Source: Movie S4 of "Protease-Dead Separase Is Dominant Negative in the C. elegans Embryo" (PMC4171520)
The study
Separase (SEP-1) is a protease that cleaves cohesin at anaphase and has other roles in cell division. The authors made worm lines expressing GFP-tagged separase with a point mutation that removes its protease activity (C1040S), and compared them with lines expressing GFP-tagged wild-type separase.

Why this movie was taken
It is the wild-type reference for a matching movie of the protease-dead protein. A live C. elegans embryo, dissected from a young adult and mounted on an agar pad, expresses wild-type SEP-1::GFP (green, shows where separase is) and the histone H2B::mCherry (red, marks chromosomes), the latter driven by the germline pie-1 promoter. Spinning-disc confocal, 60X objective, a single z plane every 30 s; 73 frames, so about 36 min. Display levels were adjusted for each colour. Single panel, with parts of neighbouring material at the edges that the paper does not identify. No scale bar or clock is shown.

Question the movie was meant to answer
Where is wild-type separase in the embryo during mitosis, and does its location or brightness change as cells divide?

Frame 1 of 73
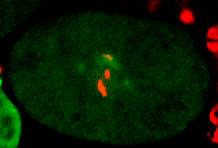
This is probably a one-cell C. elegans embryo starting its first mitosis: a single condensed chromosome set lies mid-cell and no internal cell boundary is visible. Its spindle must attach sister chromatids to opposite poles while cohesin holds them together. From other work, securin and CDK1 phosphorylation restrain separase until the anaphase-promoting complex triggers securin destruction; separase then cleaves cohesin and the sisters part. Separase also supports membrane trafficking, including cortical granule release in meiosis and vesicle delivery during cytokinesis. The movie follows wild-type SEP-1::GFP to establish where the protease goes and whether it lingers, the baseline for judging the protease-dead version.

The embryo is probably at the very start of prometaphase, with its nuclear barrier just opening. H2B::mCherry shows compact chromosomes in three separate clumps roughly across the long axis, with no diffuse nuclear H2B around them; they are probably still congressing, although a single optical plane could also cut one plate into pieces. Most SEP-1 is still spread through the cytoplasm, but it is already about one and a half to two times cytoplasmic level around the chromosomes and nearly three times around the upper ones, so entry has begun unevenly. Two faint SEP-1 foci flank the set, probably the centrosomes, and suggest a spindle roughly along the long axis. No chromatids have separated and SEP-1 shows no clear cortical enrichment. Which end is anterior cannot yet be told.

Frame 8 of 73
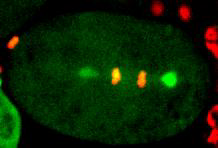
The zygote has aligned its chromosomes, split the sister chromatids and entered mid-anaphase in about 3.5 minutes. SEP-1 around the chromosomes roughly tripled within the first 30 seconds, probably as the opening nuclear envelope let it flood in. It then filled the spindle region and overlapped the tightening metaphase plate, placing the protease beside its cohesin substrate before cleavage.

Just before the sisters parted, SEP-1 dimmed on the spindle and brightened at the centrosomes. The plate split within one 30-second interval, at about 3 minutes, as expected if securin loss freed separase, although neither securin nor proteolysis is visible. Some SEP-1 still overlaps the separated chromatids.

The spindle has shifted toward the end opposite a small chromatin body, probably a polar body, so that end is probably posterior. Its centrosome has more SEP-1, though spindle rocking through a single plane could exaggerate this. No furrow or clear cortical enrichment is visible.

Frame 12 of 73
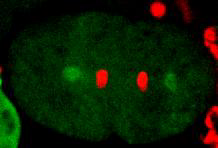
The zygote has moved into late anaphase and begun cytokinesis, while separase leaves the chromosomes it helped to part. SEP-1 overlap with the chromatids fades steadily over two minutes to little or none, while the cytoplasmic signal falls much less, so bleaching alone is unlikely. Release or local turnover could explain it.

The spindle poles move apart about as far as the sisters, while each chromatid set stays a similar distance from its pole. This is mainly anaphase B, in this embryo known to be driven largely by cortical pulling. The spindle tilts, then straightens. Both centrosomes lose SEP-1, and the posterior one becomes flattened and hollow-looking, probably as its pericentriolar material is pulled apart.

The anterior centrosome became brighter within 30 seconds, so the earlier posterior excess was probably spindle rocking or focus, not lasting asymmetry.

The cortex indents between the chromatid sets, unevenly on the two sides. SEP-1 is not visibly enriched at this shallow furrow or the midzone.

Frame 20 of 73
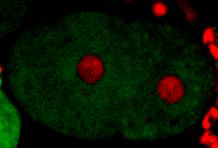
The embryo exits mitosis over these four minutes, and its two sets of sister chromatids become interphase nuclei with separase outside them. Between frames 12 and 15 each set rounds up and its H2B dims as chromatin decondenses into a larger volume; the nuclei then keep swelling more slowly, probably by import through rebuilt envelopes. SEP-1 stays dark inside both, which fits nuclear exclusion and would keep the protease away from newly loaded cohesin.

The posterior centrosome stretches into a thin band across the spindle axis and disperses, while the anterior one stays compact longer before fading. This supports cortical forces pulling the pericentriolar material apart, stronger posteriorly. The nuclei move apart, with the posterior one travelling farther.

The furrow notch persists, but completion cannot be judged because membranes are unlabelled and daughters press together. A broad SEP-1 patch persists between the nuclei, in line with the notch and roughly a quarter to a third brighter than comparable cytoplasm. It might mark the closing furrow or midbody region, where separase is known to gather, but no discrete focus forms and its structure cannot be resolved.

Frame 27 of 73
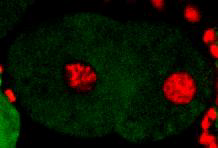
The anterior daughter enters its second mitosis ahead of its sister. Its smooth chromatin resolves into condensed clumps and strands between frames 23 and 25, about nine minutes after anaphase. The posterior nucleus keeps swelling and gaining H2B, as expected if histone is still being imported, and shows only slight texture by frame 27. From other work, early embryonic cycles lack appreciable gap phases, and AB precedes P1 because it has more PLK-1 and CDC-25 activity, while a replication checkpoint delays P1 (PMC7859328). The order and the larger anterior cell support the earlier polarity assignment, making these AB and P1.

Condensation leaves SEP-1-dark space around AB's chromatin, strengthening the case for nuclear exclusion: separase stays away from cohesin even in prophase, so AB's envelope is probably still a barrier. A small SEP-1 focus, about twice cytoplasmic level, sits against the anterior side of AB's nucleus from frame 22 to 24 and then fades from the plane. It is probably a centrosome, so separase can gather there while it is still shut out of the nucleus. The SEP-1 haze between the nuclei persists, in line with the furrow notch, perhaps at the daughter boundary, but without a discrete midbody focus.

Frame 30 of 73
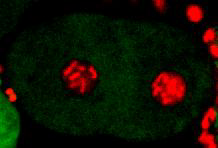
AB advances through prophase while P1 begins to follow. Over these 90 seconds AB's chromatin resolves into separate rod-like chromosomes, as expected of condensin-driven compaction. P1's fuller, more even H2B signal becomes patchy, with clear gaps by frame 30, roughly two to three minutes after AB reached a similar stage.

P1's nucleus also moves toward AB by about a quarter to a third of its diameter, mostly in the last 30 seconds, while AB's nucleus stays in place, so the embryo has not simply drifted. In P1, microtubules pulling from the cell boundary are known to draw the nucleus and its centrosomes anteriorly and rotate them, so this is probably that step, although no centrosomes are visible here.

SEP-1 remains dark between AB's chromosomes and shows no surge, so the nuclear barrier probably still holds. The furrow notch becomes shallower, probably as the daughters flatten against each other; the separate nuclear timing argues against furrow regression.

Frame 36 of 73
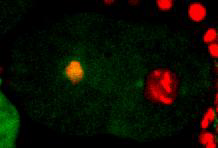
AB's nuclear barrier gives way in steps and separase floods in, while P1's is only starting to loosen. Within the first 30 seconds AB's diffuse H2B falls by about half around its condensed rods while SEP-1 is still excluded. In other work, free histone leaving the nucleoplasm marks when the worm nuclear envelope becomes permeable (PMC10355831), so the first leak probably precedes separase entry. Thirty seconds later SEP-1 appears on the chromosomes and unevenly in the surrounding nuclear space, then fills that space well above cytoplasmic level, so diffusion alone is not enough: SEP-1 probably binds chromosomes and material in the forming spindle. Chromosomes then gather from scattered rods into a compact mass within about 90 seconds, reaching late prometaphase or metaphase. SEP-1 dims around and over this mass by frame 36, as it did before the first anaphase, though a focus shift could contribute. No sisters have parted.

P1 remains in prophase at least two minutes behind: its chromosomes thicken, SEP-1 stays outside, and its nucleus shifts further anteriorly. Its diffuse H2B drops by about a third in the last 30 seconds. Small SEP-1 foci, clearer anteriorly, now flank it along the long axis. They are probably centrosomes, which supports completed rotation and predicts a longitudinal P1 spindle.

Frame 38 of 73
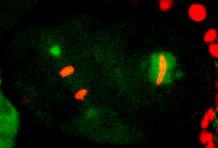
AB separates its sister chromatids while P1 admits separase and builds its metaphase plate. AB's chromosomes split within 30 seconds, and SEP-1 brightens at one centrosome; the other is faint, probably partly out of focus. As in the zygote, SEP-1 is reduced over the spindle but still overlaps the chromatids. The sisters part across the embryo's long axis, then move farther apart as the spindle tilts, its fainter pole swinging toward P1. From other work, AB's elongating spindle skews inside the confining eggshell, so this is probably that step.

P1's remaining diffuse nuclear H2B vanishes within the same 30 seconds in which AB's sisters part, leaving chromosome clumps, and SEP-1 enters to about twice the level of the surrounding cytoplasm, so its envelope has become leaky to both. Over the next 30 seconds SEP-1 around the chromosomes rises three- to fourfold and they align. Its confined, squared-off zone fits spindle binding, perhaps within envelope remnants that persist in worm mitosis. The upright plate and flanking foci confirm the predicted longitudinal spindle. SEP-1 is thus entering P1's spindle while leaving AB's, so each cell times it locally.

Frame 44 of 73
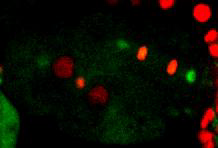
P1 repeats the separase cycle about two and a half minutes after AB, at both separase entry and sister separation. SEP-1 keeps accumulating in P1's spindle for about a minute, then drops as the metaphase plate visibly doubles and both centrosomes brighten. It may be redistributed along the spindle, though recruitment from cytoplasm is also possible. Thirty seconds later the sisters are well apart, their poles separate further, and SEP-1 fades from the chromatids. The posterior centrosome stays brighter, but the anterior one drops out of view and returns, so focus complicates that asymmetry.

AB meanwhile exits mitosis: SEP-1 leaves its chromatids, which round into pale, SEP-1-dark nuclei as chromatin decondenses and envelopes probably re-form. AB's centrosomal SEP-1 also fades.

A compact H2B body appears between AB's daughter nuclei. It is probably a polar body drawn in by the furrow, since a faint one sat at AB's margin earlier, though its path is not continuous; no chromatin bridge preceded it. A barely visible SEP-1 line running from it might mark the furrow membrane.

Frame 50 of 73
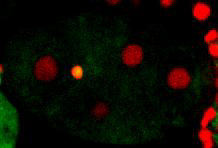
P1 exits mitosis and the embryo reaches four nuclei, again with separase outside them. SEP-1 leaves P1's chromatids within about a minute, while each compact set still lengthens across the spindle. The sets then round up, and H2B dims as chromatin decondenses and envelopes probably re-form, so clearance precedes visible decondensation, limiting SEP-1's access to newly loaded cohesin. P1's posterior centrosome stretches across the spindle axis and disperses, as in the zygote, which fits cortical pulling; its anterior one fades sooner.

AB's daughter nuclei move farther apart. The anterior one swells, while the other dims and seems to shrink, probably by leaving the focal plane. The four nuclei form a skewed diamond, which suggests ABa, ABp, EMS and P2, with ABp marking the future dorsal side.

The probable polar body brightens in both H2B and SEP-1. It may retain old separase, though focus or autofluorescence could contribute. Beside it, toward EMS, lies a small H2B-free SEP-1 patch two to three times the local cytoplasm. It could be AB's midbody or material where the new cells meet; membranes are unlabelled, so its identity is unresolved.

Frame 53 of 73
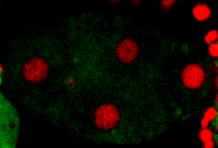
The four-cell embryo is in interphase, and its nuclei spread apart and refill with histone while separase stays outside them. Over 90 seconds, the probable P2 nucleus travels more than half its own diameter posteriorly while EMS shifts slightly anteriorly, and ABa and ABp also separate, probably through centrosomal microtubules pulling nuclei into their new cells. H2B brightens in ABa and P2, as continuing nuclear import would produce. ABp grows and brightens most, but it was probably returning to focus, which supports the earlier reading that its dimming was not nuclear shrinkage. No nucleus shows condensation or a SEP-1 surge.

The probable polar body shrinks and loses both labels within a minute, most likely by leaving the plane. This weakens its earlier brightening as evidence for separase accumulation. Such bodies are known to be engulfed and digested, but usually much more slowly. Faint SEP-1 specks appear on either side of P2's nucleus; they could be cell-boundary material or centrosomes, and their identity is unresolved.

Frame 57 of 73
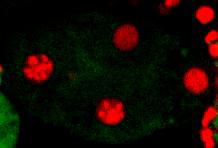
The two AB daughters, ABa and ABp, enter prophase almost together, while EMS and P2 stay behind. Their even chromatin turns granular by frame 54 and resolves into thick clumps and strands by frame 57, about nine minutes after AB's anaphase. From other work, AB descendants divide in near-synchrony, so this pairing supports calling the lower nucleus ABp and the opposite one EMS. Both nuclei also gain H2B brightness, probably because condensin-driven compaction concentrates histone, with some continuing import.

SEP-1 remains outside all four nuclei, even between the condensing chromosomes, so in this third round too separase is probably held back until the envelope opens.

EMS's smooth nucleus enlarges and moves steadily about half its diameter outward, away from ABp, probably through centrosomal pulling or cell rearrangement. P2's stays smooth. The specks beside P2 lie well away from its nucleus, and one drifts farther off along the embryo's edge, which makes centrosomes less likely.

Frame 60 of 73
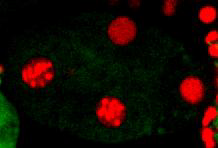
ABa and ABp continue through prophase together, still keeping separase off their chromosomes. Their clumped chromatin resolves further into short rods and strands with clearer gaps, more obviously in ABa, whose nucleus also widens slightly. SEP-1 stays dark in those gaps and shows no surge, so both envelopes probably remain barriers. Their continued pairing, while EMS and P2 keep smooth chromatin, supports the AB-sister assignment.

EMS's nucleus keeps moving outward and its visible diameter grows by about a tenth without obvious H2B dimming. Continued nuclear import fits, although a cut closer to its middle could look similar. P2's nucleus moves about a third to half its diameter toward the ABp side and slightly anteriorly, while ABp's nucleus stays nearly in place, so whole-embryo drift is unlikely. Centrosomal pulling or cell rearrangement could move it.

The SEP-1 speck nearer ABp slides farther anteriorly along the embryo's edge, further weakening the idea that it is a P2 centrosome; its identity remains unresolved.

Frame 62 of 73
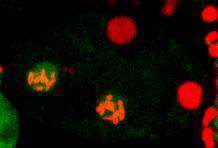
ABa and ABp open their nuclear barriers within the same 30 seconds, and separase reaches their chromosomes for the third round. Halfway through the interval ABa has lost much of its diffuse nuclear H2B, leaving separate rods, while ABp keeps more haze and SEP-1 is still dark in both. By the end SEP-1 coats the chromosomes in both cells; in ABa it also fills the space beside them above cytoplasmic level, whereas in ABp that space is fainter. So ABa is probably slightly ahead. Soluble histone seems to leak out before separase enters, as in P1, perhaps because early pores pass small proteins before the large separase complex.

The chromosomes are gathering but form no plate: this is prometaphase. EMS and P2 stay smooth and SEP-1-free while enlarging slightly, so separase entry again follows each cell's own cycle. A faint H2B body beside ABa may be the polar body returning to focus.

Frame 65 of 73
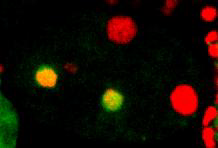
ABa and ABp build their spindles and load them with separase, and both reach late prometaphase or metaphase within 90 seconds. SEP-1 first surges through a round zone about the size of the old nucleus. That zone then contracts around the chromosomes, which merge into compact discs.

Neither cell shows the edge-on plate or two flanking centrosomes of earlier divisions. Both spindles therefore probably point through the imaging plane, as expected for AB daughters, which are known to divide left-right. ABp's mottled, SEP-1-rich disc may be a cut beside its plate.

By the end, the SEP-1 halo outside the chromosomes has dropped by about a third in ABp and somewhat more in ABa, while SEP-1 overlapping the discs has hardly fallen. ABa's disc is also the more compactly packed with H2B. ABa may therefore still be slightly ahead, though depth could mimic it; separating sisters would be hard to see in this view.

EMS becomes faintly granular, perhaps starting condensation. P2's nucleus enlarges and moves about a quarter of its diameter, mainly anteriorly; saturated H2B hides its texture. Both still exclude SEP-1. The probable polar body remains beside ABa without obvious SEP-1.

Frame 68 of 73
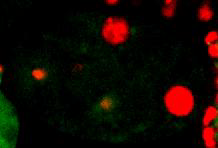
ABa and then ABp probably enter anaphase about 30 seconds apart, with their sisters parting mostly through the imaging plane. ABa's chromosome disc shrinks and loses both H2B and SEP-1 brightness within 30 seconds; ABp's tightens first, then dims in the next interval. Sister sets moving above and below the plane would do this, which strengthens the left-right spindle reading, though separation is not seen directly. By the end ABa has a compact, bright H2B body with much less SEP-1, probably one chromatid set swinging back into focus. Because H2B recovers and SEP-1 does not, separase has probably left the chromatin, as in earlier divisions. ABp remains dim in both.

EMS's H2B breaks into uneven clumps, so it is now in prophase, still without a SEP-1 surge. A clear SEP-1 focus, about five times the local cytoplasm, appears at its posterior side, with a fainter patch anteriorly; these may be centrosomes. P2 shifts slightly anteriorly, its texture still hidden. A thin SEP-1 line shows for one frame along ABp's posterior margin, facing P2, and patches lie along ABp's outer margin. They might be cortical or at the cell contact.

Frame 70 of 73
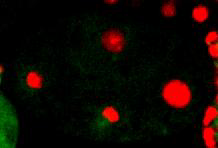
ABa and ABp each bring one clear chromatid set back into the imaging plane, and separase has left both, so third-round anaphase now looks well supported although the partner sets are not seen. ABp follows ABa: its dim H2B spot brightens and sharpens over the minute while SEP-1 drops from it, leaving a diffuse patch beside it on the outer side, probably centrosomal. ABa's set shifts by about half its own width and ABp's by most of its width, and both look longer, so the spindles are probably elongating and tilting, though the return to focus also enlarges them. From other work, these two spindles skew together to establish left-right asymmetry, but one daughter set per cell cannot show that.

EMS stays in prophase or nears envelope breakdown. Its nucleus moves inward by over a third of its diameter, and its H2B dims and blurs. With no SEP-1 surge, a shift out of focus is at least as likely as histone leakage. Its posterior SEP-1 focus fades within 30 seconds, and by the end a discrete focus, four to five times the local cytoplasm, touches the nucleus's inner side. This is probably a centrosome in a new position or plane. P2 moves toward the EMS side, still excluding SEP-1. ABp's marginal SEP-1 fades into patches, weakening the cortical reading.

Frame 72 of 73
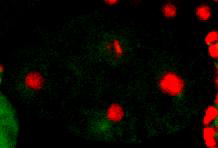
EMS now probably opens its nuclear barrier, about five minutes after ABa and ABp. Its bounded H2B haze persists, still fading, for 30 seconds, then vanishes, leaving a thin chromosome bar and faint fragments in a weak SEP-1 haze. That favours histone leakage over the focus shift I preferred earlier, although the sparse chromatin suggests that the plane cuts only part of the set. The SEP-1 focus on the nucleus's inner side persists for the first 30 seconds, strengthening its reading as a centrosome, and then merges into the haze. SEP-1 entry looks modest beside the earlier surges. The bar lies roughly across the embryo's long axis, hinting at the anterior-posterior spindle that P2 signalling is known to orient, but this is not yet a clear plate.

ABa and then ABp exit mitosis: their visible chromatid sets round up and dim as chromatin probably decondenses, with SEP-1 still absent. The SEP-1 focus beside ABp sharpens, then spreads, as expected of a dispersing centrosome.

P2's nucleus moves anteriorly toward EMS and its visible diameter shrinks by about a fifth, perhaps through focus. A faint SEP-1 spot at its posterior edge may be a centrosome; no SEP-1 surge occurs.

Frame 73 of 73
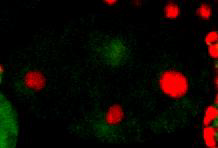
EMS concentrates separase where its chromosomes were, which supports nuclear envelope breakdown: within 30 seconds the weak SEP-1 haze becomes a clear, diffuse zone about nuclear size, well above the cytoplasm. Entry that looked modest in the last note was therefore probably just beginning or cut off-centre. H2B disappears from the zone altogether, so the chromosomes have probably left the plane, as that sparse bar already suggested. The SEP-1 is probably binding the forming spindle around them, but neither alignment nor anaphase can be judged.

The ABa and ABp daughter nuclei dim further as chromatin decondenses, the ABa one also widening. SEP-1 stays outside both, and the focus beside ABp's spreads, probably as its centrosome disperses. P2's visible nucleus regains its width, so its earlier shrinkage was probably focus; its posterior SEP-1 spot does not persist.

The movie ends with P2 still excluding separase while EMS loads it, repeating the pattern of each cell timing entry and clearance by its own cycle.

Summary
Separase must reach cohesin in mitosis but probably be kept from chromosomes otherwise, and this embryo combines nuclear exclusion with rapid entry and clearance. The zygote's nucleus was already opening in the first frame; SEP-1 flooded in by 0.5 min, dimmed on the spindle as centrosomes brightened, and sisters parted by 3 min. SEP-1 left the chromatids by 5.5 min, and two rounded SEP-1-dark nuclei had formed by about 7 min.

AB condensed chromosomes from about 12 min, admitted SEP-1 at 15.5 min and split them by 18 min. P1 followed 2.5 min later at both steps (18 and 20.5 min), giving four nuclei by 24.5 min. ABa and ABp loaded SEP-1 together at 30.5 min and probably entered anaphase at 32.5 and 33 min, with spindles through the imaging plane. In every cell that could be timed, entry preceded sister separation by about two to three minutes. EMS loaded SEP-1 at 35.5–36 min, while P2 still excluded it. Securin, cohesin and proteolysis were not imaged; their roles come from other work.

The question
The movie answers location clearly and brightness partly. Wild-type SEP-1 is cytoplasmic and excluded from nuclei through interphase and prophase (frames 20–31, 50–61), with small probable centrosomal foci beside some nuclei before they open (frames 22–24, 31–36, 68–71). It concentrates on chromosomes and the spindle region after nuclear opening (frames 1–6, 32–41, 62–66), becomes much stronger at centrosomes around anaphase onset (frames 6–9, 37–42), then clears from chromatids (frames 8–12, 38–46, 66–70). Between the first two daughters it leaves only a broad patch, about a quarter to a third above comparable cytoplasm. The matching protease-dead movie shows a discrete focus there, so such a focus can be detected; its absence here could be biological or due to the plane. A small SEP-1 patch near AB's division site is unresolved.

Local rises and falls are real in kind, recurring in cells at different times, but uncalibrated. Cytoplasmic signal falls by nearly nine-tenths by frame 73. The bright neighbouring SEP-1 material ends only about a quarter below its start (two-fifths below its peak), and the protease-dead embryo's cytoplasm loses about two-fifths over a similar movie. Bleaching at those rates would not explain the fall; depth, the display floor, turnover or embryo differences may contribute.

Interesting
1. Diffuse histone falls before SEP-1 enters in AB, P1 and ABa, and probably EMS, where focus also changed; the protease-dead zygote does the same. Loss of free histone is an established sign of envelope permeability in this embryo (PMC10355831), so opening may be graded, passing small proteins before the large separase complex. Fairly sure of the order, moderately sure of the reason. Test with faster z-stacks, inert tracers of different sizes and a nuclear pore marker.

2. SEP-1 drops over the spindle as centrosomes brighten around anaphase onset, in the zygote and P1, and partly in AB. In the protease-dead movie centrosomes brighten strongly while the plate is still whole, so this shift probably needs neither the protease activity of the tagged protein nor sister separation. SEP-1 might move along microtubules or be recruited separately from cytoplasm. Fairly sure of the change, unsure of the route. Photoconverting spindle SEP-1, with and without dynein, would distinguish these; securin reporters would relate it to activation.

3. SEP-1 leaves chromatids before they visibly decondense. This could protect newly loaded cohesin, by release or local destruction. Confident in the order, unsure of mechanism. Test by photoconversion, a nuclear envelope marker and tethering separase to chromatin, then scoring cohesin in the next cycle.

